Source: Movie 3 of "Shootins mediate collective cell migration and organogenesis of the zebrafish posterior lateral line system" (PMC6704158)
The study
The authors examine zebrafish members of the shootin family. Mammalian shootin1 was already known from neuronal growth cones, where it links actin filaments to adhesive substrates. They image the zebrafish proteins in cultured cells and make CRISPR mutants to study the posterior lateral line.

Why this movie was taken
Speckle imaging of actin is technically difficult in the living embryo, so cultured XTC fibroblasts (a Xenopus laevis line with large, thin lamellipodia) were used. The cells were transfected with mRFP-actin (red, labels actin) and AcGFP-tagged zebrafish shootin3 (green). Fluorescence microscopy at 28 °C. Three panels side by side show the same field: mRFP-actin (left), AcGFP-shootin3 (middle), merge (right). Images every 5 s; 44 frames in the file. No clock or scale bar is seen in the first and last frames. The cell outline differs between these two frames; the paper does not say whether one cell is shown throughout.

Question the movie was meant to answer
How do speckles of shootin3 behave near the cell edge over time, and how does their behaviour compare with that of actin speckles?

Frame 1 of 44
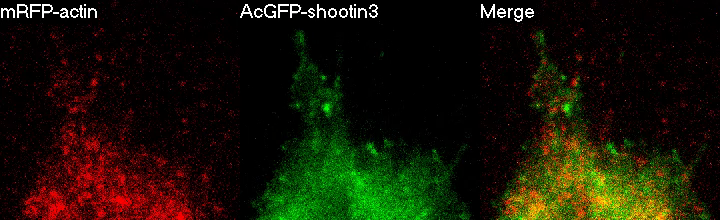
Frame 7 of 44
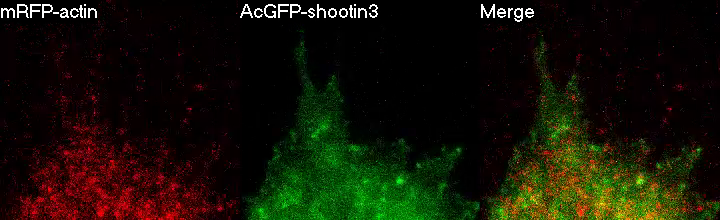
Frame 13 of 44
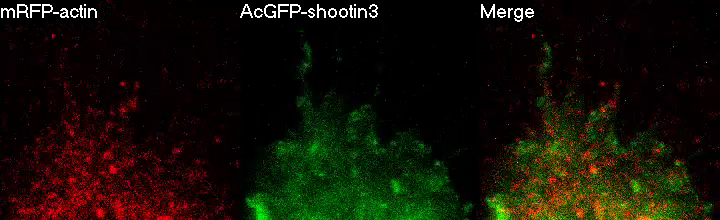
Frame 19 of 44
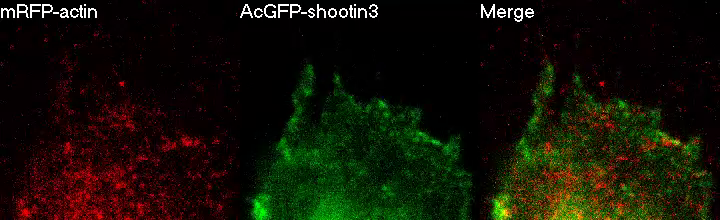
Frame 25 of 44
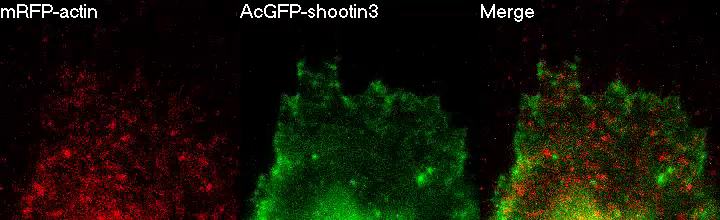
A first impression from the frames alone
The main shootin3 cluster seems to brake sharply and live on as the slow opposite-flank cluster. Seen in the close-ups: the main cluster moves quickly toward the cell body until about frame 14. A compact cluster at nearly the same lateral position then creeps inward from about frame 15-20 to frame 31. By eye its speed falls roughly four-fold. The earlier notes treat these as two features. If it is one feature, a single shootin3 assembly lasts over 100 s and crosses from fast to slow network. The slowing falls as the cell turns its protrusion into a broad lamellipodium (frames 14-21), and the brighter cluster at the flank margin sits at a similar depth then. Inference: the cluster may cross a lamellipodium-lamella boundary, or flow may slow locally as a clutch engages. The track is weak around frames 16-19, where the cluster dissolves into haze, so replacement by a new cluster is possible.

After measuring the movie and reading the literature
Shootin3 spot slows mostly as actin slows
In one cell, a bright shootin3 signal moving inward slows about four-fold while the actin around it slows about three-fold, so most of the slowing fits being carried by actin, but it may pass from one spot to another and it lags behind actin for part of the time.

This concerns one shootin3 signal in one spreading fibroblast. Tests that would settle it, marking the spot by photoconversion and imaging adhesions, cannot be run on this movie.

The identity test came out against a simple single cluster. Segmented alone, the original spot is distinct only to frame 9, while a neighbouring speckle joins from the left and supplies the peak that continues. At frames 13-18 the signal spreads into two parts and haze before a compact spot reappears. The kymograph streak is nearly unbroken, so I give about 40% that original material survives in the later spot.

The slowing itself is real. Three repeated frames, one at the kink, were removed. The original spot moved 2.97 px per frame and the later one 0.78, a 3.8-fold fall. A fit to the joined track gave 4.6-fold, inflated by the jump between spots.

Does shootin3 brake, or is its road slower? In seven separate windows, signal and actin speeds agree in five. The signal is faster once, where the track jumps, and slower once: 0.59 against 1.01 in frames 31-38, at every window size tried. Of 19 other shootin3 tracks, 16 have intervals that include actin speed, but many are wide, three are slower, and speeds correlate weakly (r=0.13). A faint spot at x=97 seems to stall where actin still moves. Some late drag on shootin3 is therefore not excluded.

Even so, most of the slowing fits carriage. Actin already ran at 2.65, 1.74 and 0.85 px per frame in successively deeper bands during frames 1-7, before the signal arrived. A point carried by red-channel flow alone ends 2 px from the observed endpoint, though it trails midway. Outer flow also weakens with time. I put carriage as the main cause at about 60%. What sets the actin gradient is untested.

Neither of the two other speckle movies shows a comparable kinked streak in the strips sampled; actin slows inward in both late, more mildly.

The source paper reports similar mean speeds and plots pooled values spanning both phases. Its supplementary Figure S1 is only a diagram. A fast outer and slow inner zone, set by adhesions, was described in 2008; talin in this cell line and shootin1b elsewhere ride actin. What remains is one shootin3 example of a known flow pattern, with uncertain identity and one unexplained lag.

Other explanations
1. Handover between spots (original to left speckle at frames 7-9, or a new spot after frames 14-18). For: separate peaks, the jump, haze, contrast minimum. Against: near-unbroken streak and constant x (74-77) after frame 8. About 60%; compatible with carriage by actin. 
2. Partial grip on the substrate: signal lags actin. For: 0.59 vs 1.01 in frames 31-38, 3 of 19 other tracks slower than actin, x=97 stall. Against: lag appears about 90 s after the main slowing, and 5 of 7 windows agree with actin. About 20% as a real contribution late on; about 10% as the cause of the main slowing. Needs an adhesion marker. 
3. An adhesion-set boundary slows actin, which carries shootin3. Consistent and untested; it is one possible reason for the actin gradient. 
4. Whole-cell slowing in time: real but partial (2.98 to 1.70). About 10% as sole cause. 
5. Repeated frames or drift: about 3%; slowing survives removal, and speed varies with depth within the same frames.

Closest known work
Nearest: PMC2535565 (passages opened). Fast lamellipodium and slow lamellum with an abrupt change (for example 6.2 to 2.4 um/min), triggered by nascent adhesions; it notes single speckles may be hard to follow across the change. Left as new: a shootin3 signal followed through such slowing, in one cell, with identity unproved. 
PMC10733299 (passages opened): XTC talin flows with actin, stands still or switches; actin slows within 0.5 um of the outer edge of mature adhesions. Differs: talin, single molecules, adhesion marker. 
PMC12533206 (passages opened): shootin1b and L1 move back with actin as a slippery clutch in dendritic cells. Differs: no passage read follows one cluster through a change of speed. 
PMC5539652 (passages opened): review; adhesions influence local actin flow. 
PMC6704158 (source, opened).

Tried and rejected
My earlier statements of no clear slip, 4.6-fold slowing and 85% for carriage were withdrawn after the non-overlapping-window and other-track tests. Bleed-through: red contrast at the signal no higher than nearby. Frozen early flow field overshoots to y=178. Masked green-channel surround flow: weak (0.2-0.6) and below the red speeds, not relied on because the peak is confounded by static haze or masking. A faint lower branch after frame 13 to y about 163: too weak to claim.

